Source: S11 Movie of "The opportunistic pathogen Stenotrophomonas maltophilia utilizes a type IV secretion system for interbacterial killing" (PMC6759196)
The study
The authors examine a type IV secretion system of the opportunistic bacterium S. maltophilia and its candidate secreted proteins. One candidate of unknown function, Smlt3024, is made artificially in E. coli to see what it does to the cells.

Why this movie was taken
It is the non-induced control in a set of three. The E. coli cells carry the plasmid pBRA-pelB-smlt3024, in which Smlt3024 is fused to a PelB signal that directs it to the periplasm. The promoter (PBAD) is switched on by L-arabinose and repressed by D-glucose; here the agar contains 0.2% D-glucose. The companion movies show the same strain with L-arabinose, and an empty plasmid with L-arabinose. Single panel, greyscale, apparently phase contrast (cells dark), with no fluorescent marker; cells lie between agar and a cover glass, and E. coli experiments were kept at 37°C. One image every 10 min; the printed clock runs from 0 to 500 min. Scale bar 5 µm.

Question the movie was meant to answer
How do individual E. coli cells grow, divide and look over time when expression from this plasmid is repressed?

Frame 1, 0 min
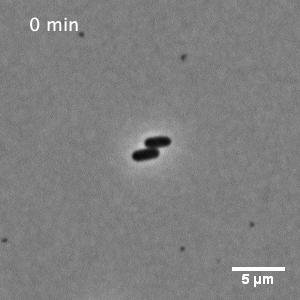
Two E. coli cells are starting out here as ordinary, intact rods, each about 2.5 µm long and 1 µm wide. Such a rod keeps its shape because a peptidoglycan wall, lying in the periplasm between the inner and outer membranes, resists turgor. In E. coli generally, MreB-guided synthesis inserts new wall along the sides so the cell lengthens at near-constant width, then an FtsZ ring directs septum building at midcell.

The plasmid could challenge this envelope: PelB would route Smlt3024 through the Sec machinery into the periplasm, where a toxic protein might disturb wall, membranes or growth. Here that route should be closed. Without arabinose, AraC holds PBAD off, and glucose lowers cAMP, depriving the promoter of CRP activation. The movie therefore asks what cells carrying the gene do when they make little or none of its product, the baseline for the arabinose-induced cells.

Both cells have smooth sides, rounded poles and uniformly dark, phase-dense cytoplasm, so neither shows swelling, blebbing or lysis. Their short length and lack of a clear midcell constriction suggest they are early in their cycle. They lie side by side, partly overlapping, and are probably recent sisters, though the division was not filmed. One frame cannot yet show that they are growing.

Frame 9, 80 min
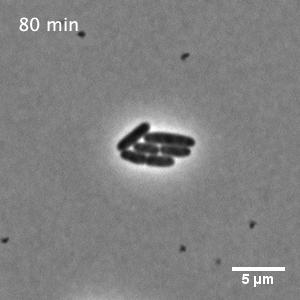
The cells are growing and dividing steadily, so carrying the repressed plasmid does not block elongation or septation. Summed cell length rises almost fourfold in 80 min, from about 5 to 19 µm, a mass doubling time near 40 min if width is constant, as it appears to be.

Each founder lengthened for 40 min or more before dividing, which supports the earlier guess that both were early in their cycle. One constricted at midcell by 40 min and separated by 50 min; its daughters then divided again, or nearly so, by 80 min. The other divided between 50 and 70 min at a slightly off-centre constriction, and its unequal daughters, now about 3.7 and 4.8 µm, are still elongating. These offsets are ordinary cycle variation and explain six cells rather than eight.

Growing rods push on attached or adhering neighbours: one sister pair slid side by side, and another cell pivoted outward. None swells, filaments or lyses.

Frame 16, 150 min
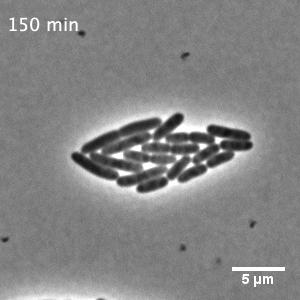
The colony is still in steady exponential growth: summed cell length rises from about 19 to nearly 70 µm in 70 min, a doubling time just under 40 min, unchanged from before. Cell number reaches about 20, counting still-joined daughters, so septation roughly keeps pace with elongation and repression is holding with no general sign of harm.

The offset between the unequal sisters has widened into a difference in growth rate. The larger constricted at midcell by 100 min and its daughters split again by about 130 min. The smaller, the outward-pivoted cell, lengthened only from nearly 4 to 8.4 µm, a doubling time near 60 min, and a midcell constriction first became clear at 140 min. Its division is therefore late partly because it elongates slowly, not only because its septum was delayed by chance. It is on the open flank of the colony, so crowding is an unlikely cause.

Between agar and glass, the rods spread as a single layer. Elongation drives them apart end to end, and daughters hinge or slide at new poles, leaving small gaps. Interior cells look paler, probably a phase-contrast effect of crowding rather than cytoplasmic loss, since their outlines stay intact.

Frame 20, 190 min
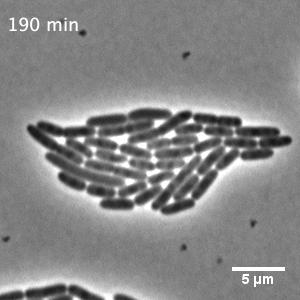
The colony doubles its biomass again: summed cell length reaches roughly 135 µm, and about 20 cells become about 40, counting joined daughters. Repression therefore still permits wall growth and septation at the same pace, with no swelling or lysis.

Growth is not uniform, however. The slow, late-dividing cell split by 160 min, but its two daughters on the colony edge stay near 4 µm through 190 min while most relatives lengthen and divide. Slow elongation has thus passed from mother to daughters and deepened. Crowding is an unlikely cause at the edge; inherited damage or a change in plasmid state is possible but untested here. Another edge cell lengthens from about 5 to 8 µm without a clear septum, a doubling time near 60 min, so it too grows slowly and its division lags.

Growing rods also reorient one another: one near the lower edge is turned almost across its neighbours, then realigns with them as it elongates.

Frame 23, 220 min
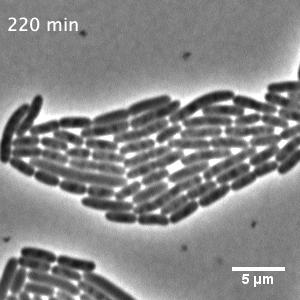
The colony keeps growing under repression, with roughly 65 to 70 cells in view after about 40. That fits the earlier doubling time near 40 min, although exact counting has ended because one tip has left the view and met a neighbouring microcolony, mixing the lineages.

The slow lineage stands out more. Its two edge cells remain near 4 µm and undivided, about 60 min after their birth, while an adjacent edge cell roughly doubles to 6 µm in 30 min. Neighbours this close share nutrients, so the defect is probably inherited; the two cells stay dense and intact, unlike lysing cells. The long undivided cell reaches only about 9 µm, so its elongation has slowed as well as its septation.

Elsewhere, growth pressure swings the tip cells upright and across the colony end. Two long edge rods curve against neighbours, probably because their walls bend elastically under contact forces. Bright gaps mark mismatched packing, with no sign of lysis.

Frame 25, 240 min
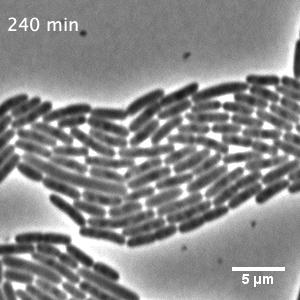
The repressed colony keeps growing at close to its earlier pace. The curved edge rod, about 6.5 µm long at 220 min, constricts off-centre by 230 min and by 240 min has become two daughters of about 4 and 5 µm, roughly a 40% gain as a 40-min doubling predicts.

The slow pair on the upper edge does not follow: its two cells stay near 3.5 and 4 µm, with no net elongation some 80 min after birth. Their neighbours push outward, and the margin folds into a notch where the pair meets, probably because stalled cells act as passive links hinged at their poles. They remain dense and intact, so this looks like arrest or very slow growth, not lysis.

The long interior cell reaches about 10.5 µm, still without a clear septum and growing well below the colony rate. Filamentation therefore does occur here, though rarely. At the colony's tip, obliquely packed cells enter the view, probably from contact with another microcolony.

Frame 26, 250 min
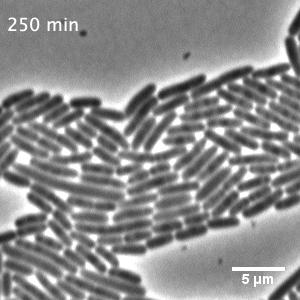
The colony is still growing under repression, and that growth now closes its gap with the neighbouring microcolony below. In the contact zone, edge rods from both sides pack obliquely, so parentage is hard to assign there. On the neighbour's edge, a roughly 5 µm cell already constricted at midcell becomes two daughters lying side by side, probably because compression buckled the chain at its new poles. Rods caught in the seam look paler within 10 min, supporting a crowding effect on phase contrast rather than cytoplasmic loss.

Growth differences persist within the colony. An upper-edge rod lengthens from about 5.3 to 6.3 µm, matching a 40-min doubling, while the slow pair stays near 3.3 and 4 µm. One of the pair tilts further outward and deepens the notch, as expected if growing neighbours push stalled cells. The long cell reaches only about 10.8 µm, still without a visible septum. No cell visibly swells or lyses.

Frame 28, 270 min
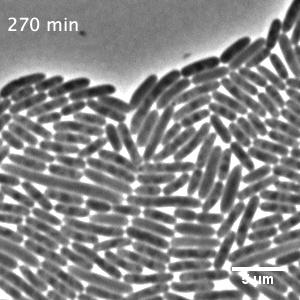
The repressed cells keep growing near their earlier pace, and their expansion now closes the remaining open space between this colony and its neighbours below. Two upper-edge rods, the 6.3 µm one and a 4.7 µm neighbour, both divide by 260 min. Their four apparent daughters total about 15 µm at 270 min, against 11 µm before, as a 40-min doubling predicts. These daughters start nearly end to end, then slide partly past one another, so the single-file margin thickens.

The slow pair remains near 3.3 and 3.6 µm, about 110 min after birth, while the rod touching it grows from 4.5 to roughly 7 µm, probably as a joined pair. The notch sharpens because its flanks advance. The filament reaches at least 11.8 µm, about 10% longer, with no visible septum.

A few interior rods look paler than equally crowded neighbours, so crowding alone may not explain paleness; lower density or a different depth is possible. Their outlines stay intact, with no visible lysis.

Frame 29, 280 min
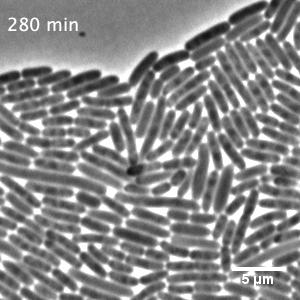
Growth under repression now appears to push the crowded sheet out of its single layer. Where rod tips converge behind the notch, a dark, roughly 1 µm-wide spot appears within 10 min, probably a cell tilted upright or squeezed over a neighbour, lengthening the optical path. Smaller dark overlaps appear elsewhere. Lysis would make a cell paler.

Most edge rods still elongate about 20% per 10 min (3.8 to 4.6 µm, for example), as a 40-min doubling predicts. The suspected joined pair beside the notch separates, and its outer daughter swings along the margin. Just inside, another rod divides and its daughters kink at their new poles.

The slow pair stays near 3.1 and 3.6 µm. Growing cells behind push its meeting point outward by about 2 µm and tilt one member upward, so the notch now shallows rather than sharpens. Several smooth-looking interior rods, including a pale one, also show no measurable elongation, so slow growth is probably not confined to that pair.

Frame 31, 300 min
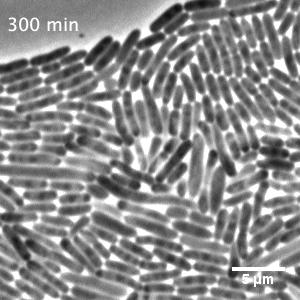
One member of the slow pair loses nearly all its phase density in one 10-min step, most likely because its envelope failed and its contents leaked out. It was a 3.2 µm rod of ordinary darkness at 280 min; by 290 min it keeps its outline but is about as pale as the empty agar, and by 300 min only faint remnants lie beside its sister, which stays dense and does not lengthen. No cell visibly lies over it. Sinking below focus cannot be fully excluded, but this is the best candidate for lysis so far, in a lineage that was already failing to grow. One such cell does not show that Smlt3024 was made.

Around it, growth under repression buckles the crowded sheet into a second layer. The dark spot behind the notch gives way to several dark, rod-length shapes lying over paler neighbours, which supports tilting or overriding. One end of a roughly 8 µm rod darkens as the rod lengthens to about 9 µm, probably climbing over its neighbours. In other E. coli colonies, too, pressure built up by growth against friction buckles a single layer upward (PMC6411370).

Margin rods rotate upright beside the surviving slow cell and fill the notch. Two broad interior rods also grow little, from about 5.3 to 5.9 µm and 4.4 µm unchanged, where a 40-min doubling predicts about 40%.

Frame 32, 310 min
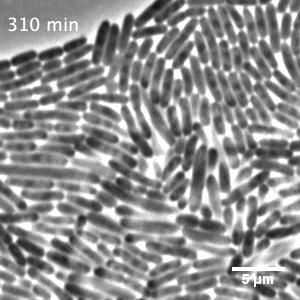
Growth under repression keeps driving the crowded sheet out of plane, and some rods now appear to stand up. Two end-to-end interior cells, ordinary in density at 300 min, darken together as they shift about 1 µm, probably lifted over neighbours. Nearby, a short rod gives way to a round profile about 1 µm across, as expected for a rod tilted end-on rather than one losing its shape.

The curved 9 µm rod now shows only about 7.5 µm. Intact cells would not shorten like this, so it has probably tilted or lost a daughter from view; its earlier lengthening may partly reflect tilt too.

At the margin, growth remains fast: a 3.9 µm rod apparently divides into daughters totalling 4.8 µm, while two adjacent rods pivot nearly upright. A broad interior rod only reaches about 6.1 from 5.9 µm, and the filament shows no septum. Faint cells in interior gaps leave defocus or isolated lysis unresolved.

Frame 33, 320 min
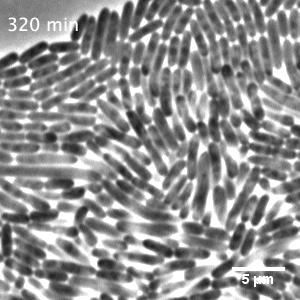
Growth under repression continues at the margin, and the rods now meet pressure by pivoting as well as stacking. Two short rods that lay along the edge beside the upright group have apparently swung to stand with it, extending the palisade. An upright member lengthens from about 4.0 to 4.9 µm, as a 40-min doubling predicts. Pivoting shortens the edge each cell occupies, so it probably relieves compression along the margin while the front moves outward.

Deeper in, tilting seems to work both ways. A dark, 1.7 µm profile gives way to a roughly 3.8 µm rod, too much for growth, so a tilted cell has probably settled flatter, though neighbour exchange is possible. New round, dark profiles elsewhere suggest other rods standing on end.

The broad interior rod beside it stays near 6.3 µm, and the pale broad rod next to the filament gains only about 5%. The filament still shows no septum. No swelling or clear lysis is visible.

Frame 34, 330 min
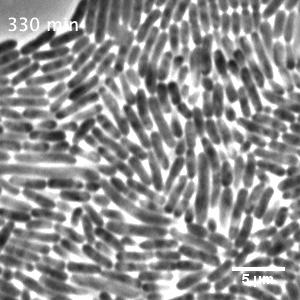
The repressed cells keep elongating and dividing at the margin, and growth behind now carries the palisade's inner ends about 1.5 µm outward, pushing most upright tips out of view. Two free-edge rods beside it lengthen from about 3.1 to 3.8 µm and 2.9 to 3.4 µm, near the 20% a 40-min doubling predicts. The second also swings toward the palisade's orientation, as expected if advancing neighbours drag its end along.

Just inside, two long rods of about 6 µm apparently each separate into two daughters. The daughters kink at their new poles, probably because the finished septum no longer resists bending under compression.

Deeper in, the broad rods remain slow: the one near 6.4 µm gains about 5%, the pale one barely changes, and the filament shows no septum. Another rod, about 5.7 µm long, slides roughly 1 µm with little elongation, and its pale stretch regains density. That favours tilt or depth over leakage there; no cell clearly lyses.

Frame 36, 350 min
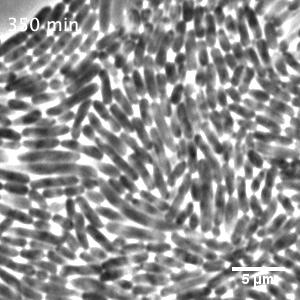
Under repression, rods at the free margin keep dividing, and their growth smooths the front. At 340 min they lie side by side, some near 4 µm. By 350 min staggered ranks of roughly 2.4 µm cells replace them, probably daughters of near-simultaneous divisions. The ranks turn obliquely as cells behind push outward, filling the step beside the palisade.

Just behind, compression is vented vertically, as pale, flat rods give way within 10 min to a dark stack. A short rod's outline beside it shrinks from about 1.8 µm and ends nearly round. It is no wider than a normal cell, so a spheroplast is unlikely, but it does not darken either, as a rod standing on end should; it may be sinking out of focus or losing contents.

Two broad interior rods stay near 5.7 and 6.7 µm, despite their neighbours' growth. The filament has probably divided off-centre at last: by 350 min a gap as bright as those between neighbouring cells sets off a short cell of about 2 µm at its inner end, leaving a main piece of about 5 µm. A neighbour slid against its tip could look similar. Its outer stretch fades, so tilt or local leakage may hide the rest. No cell visibly swells.

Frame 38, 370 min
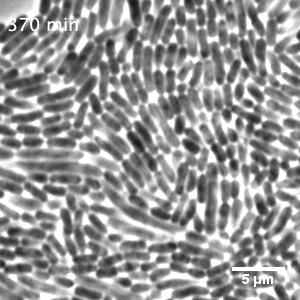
Under repression, cells still grow, but the crowded sheet has almost stopped spreading sideways and now looks more ordered. Neighbouring positions move apart by only about 2% in area per 10 min, where a 40-min doubling kept in one plane would give 19%. Growth must be turning upward, slowing, or both; in other E. coli colonies interior cells flow up while the flat rim spreads (PMC6411370). Behind the palisade, blurred overlapping cells give way by 360 min to parallel rods of roughly 2 to 2.5 µm, and a dark stack near the margin resolves into separate flat rods, so stacking there is transient; a sharper focal plane could add to this. New dark rods deeper inside suggest that compression lifts other cells elsewhere.

At the margin, staggered rods lengthen from about 2.4 to roughly 3 µm and swing more upright as the front advances.

One broad interior rod stays near 6.6 µm for 20 min while the rod beside it, about 4.2 µm at 360 min, divides into daughters of 2.2 and 2.6 µm by 370 min. Shared nutrients cannot explain that contrast, so its slowness is probably cell-intrinsic. The gap near the filament's inner end persists, which supports a completed division, and its main piece is traceable again for about 6 µm, which favours tilt over leakage. The short cell that had rounded becomes paler by 370 min, against an end-on rod.

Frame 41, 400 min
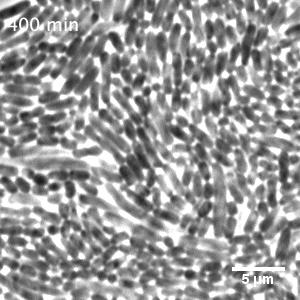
The repressed cells are still dividing, while sideways spread stays near 1 to 3% per 10 min, so average cell length in the packed sheet seems to be falling. Rods that were about 2 to 2.5 µm long in the lower half give way to many profiles of 1 to 1.7 µm. Some are round and dark, as expected for rods standing on end; others are probably newborns. If growth is slowing as nutrients run down, E. coli would also divide at smaller size, but vertical growth could equally account for the poor spread. The last bare corner has shrunk to a sliver by 400 min.

The broad interior rod stays nearly fixed, about 6.5 then 6.8 µm, where a 40-min doubling predicts almost 70%, while short cells line up beside it. Its middle seems to vanish at 380 min, but a continuous, paler rod is back by 390 min, favouring overlap or defocus over rupture.

The former filament's main piece is distinct for only about 5 µm, still set off from the short cell at 380 min. Elsewhere, the pale cell that had rounded is only a faint remnant by 390 min, with nothing lying over it; it has probably leaked or sunk out of focus. No cell visibly swells.

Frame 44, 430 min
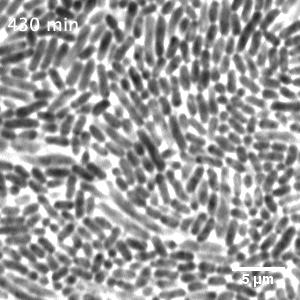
Under repression, most cells are still intact, but the packed sheet spreads by only about 2% in area per 10 min and many cells now lengthen slowly. Two adjacent rods stay near 3.0 and 2.4 µm for 30 min, while two nearby rods lengthen from about 2.4 to 3.0 µm as neighbours swing them upright. A 40-min doubling would give nearly 70%. Since flat rods themselves lengthen slowly, upward growth cannot explain all of it; local nutrient or oxygen depletion is the likeliest cause, though neither is measured. Division probably continues: a rod of about 5 µm gives way to shorter, angled ones.

Overlap eases as well. In the lower half, crowded profiles resolve into flat rods of about 1.8 to 2.3 µm with clear gaps, so much of the shortening I inferred at 400 min was probably tilt and stacking. Sharper focus may contribute.

The broad interior rod is still traceable for about 6.5 µm, but it narrows under an apparent overlapping cell, which could hide a late constriction. Below the former filament, an already pale rod of about 3 µm and a shorter pale cell fade to faint remnants between 400 and 430 min with no cell covering them. They have probably lost their contents, though sinking below focus remains possible. No cell visibly swells.

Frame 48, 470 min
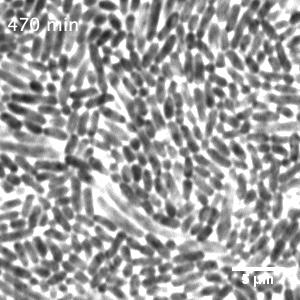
Under repression, the cells still grow, but now clearly below the early pace and very unevenly. On the upper flank, one rod lengthens steadily from about 3.1 to 4.9 µm in 40 min, and two neighbours from about 3.1 to 4.2 and 3.2 to 3.8 µm. A nearby 2 µm rod gains under 10%, where a 40-min doubling predicts 100%. Nutrient or oxygen limitation would probably slow all of them, so cell-to-cell differences must add to it. The growing rods show no clear separation, so they give no support to smaller-sized division here, though hidden septa are possible.

Compression still rearranges cells: a 1.7 µm profile shortens progressively to about 1 µm while darkening, as expected for a rod tipping on end.

The long pale rods remain near 6 µm while neighbours move. One looks about 1.3 µm wide at one end and tapers at the other; tilt or overlap is likeliest, but mild swelling cannot be excluded. No cell clearly lyses.

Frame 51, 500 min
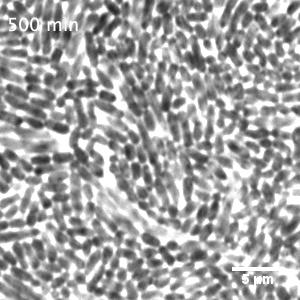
Under repression, cells are still completing divisions at the end of the movie, although growth is well below its early pace. On the upper flank, a rod of about 5 µm with a midcell constriction at 480 min is replaced by two staggered rods of about 2.3 and 2.8 µm at 500 min; the separation itself is lost to defocus at 490 min. Nearby, a dark rod of about 5.4 µm has probably split too, its daughters kinking apart. These daughters are about as long as the founders, which weakens my idea of smaller-sized division.

Another rod gains only about 12% in 30 min, and its short neighbours gain even less, consistent with local limitation plus individual variation.

The broad pale rods look fainter and partly covered. Overlap or altered focus is likeliest, but leakage cannot be excluded. Most cells remain ordinary rods, so this control shows sustained growth and septation, with rare slow or elongated cells as its background.

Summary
E. coli grows by inserting new wall along its sides, then building a septum at midcell. With arabinose absent and glucose present, PBAD should be off, so this envelope machinery should work without periplasmic Smlt3024. Two rods of about 2.5 µm at 0 min gave six cells by 80 min, about 20 by 150 min and about 40 by 190 min. Summed length rose from 5 to roughly 135 µm, a doubling time near 40 min. Growth pushed the colony against its neighbours by about 250–270 min. From 280 min confined rods stacked, tilted and probably stood on end, while margin cells kept near the early pace until at least 330 min. From about 350 min the sheet spread sideways only about 2% per 10 min, against 19% for the early pace, because growth turned upward, slowed, or both. By 430–500 min traceable cells elongated slowly and unevenly, probably from nutrient or oxygen limitation, yet some still divided. Most cells stayed ordinary rods. A few were slow or elongated, including one that reached at least 11.8 µm and probably split off-centre by 350 min. One slow cell lost its phase density by 290 min, probably by lysis, and a few pale cells faded later. No cell clearly swelled.

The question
With the plasmid repressed, cells elongate at near-constant width, divide near midcell at a few micrometres' length, and nearly all stay smooth and phase-dense. The movie answers this clearly up to about 250 min: frames at 0, 80, 150 and 190 min show the exponential growth, and 240 min shows a sheet of mostly normal rods. After 280 min the answer is partial, because stacking, tilt and defocus hide lengths, septa and isolated lysis; 500 min shows mainly that intact, rod-shaped cells persist. Repression itself is not measured. The companion movies give the comparison: with arabinose, empty-plasmid cells also fill the field and stack from about 290 min, whereas cells induced for Smlt3024 increase their total area only about sevenfold in 500 min, a doubling time near 3 h, and still divide as short rods.

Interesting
First, a slow-growing cell, with a doubling time near 60 min by 150 min, passed its slowness to two daughters that stayed near 3–4 µm from about 160 to 280 min. One of them turned pale within 10 min at 290 min. This suggests inherited damage, a plasmid-state change or leaky expression. I am fairly sure of the slowness and think lysis likely, but do not know the cause; an edge cell in the empty-plasmid movie also turned pale abruptly at 250 min, so Smlt3024 is not needed for such events. A PBAD reporter, a plasmid-copy marker, propidium iodide and an empty-plasmid glucose control could separate these.

Second, a few long or broad, pale rods grew little; one stayed near 6.6 µm from 350 to 370 min while its neighbour divided. The empty-plasmid movie also holds long, pale rods, so these are probably background. I am moderately sure of slow growth but unsure of paleness. FtsZ-GFP and a membrane dye in a single-layer microfluidic chamber would test this.

Third, crowded rods tilted and stacked from 280 min, and some stacks flattened again by 370 min, suggesting growth pressure buckles the sheet reversibly, though net growth probably continues upward. I am fairly confident, though focus changes contribute. Confocal z-stacks of cytoplasmic GFP on agars of different stiffness could test it.

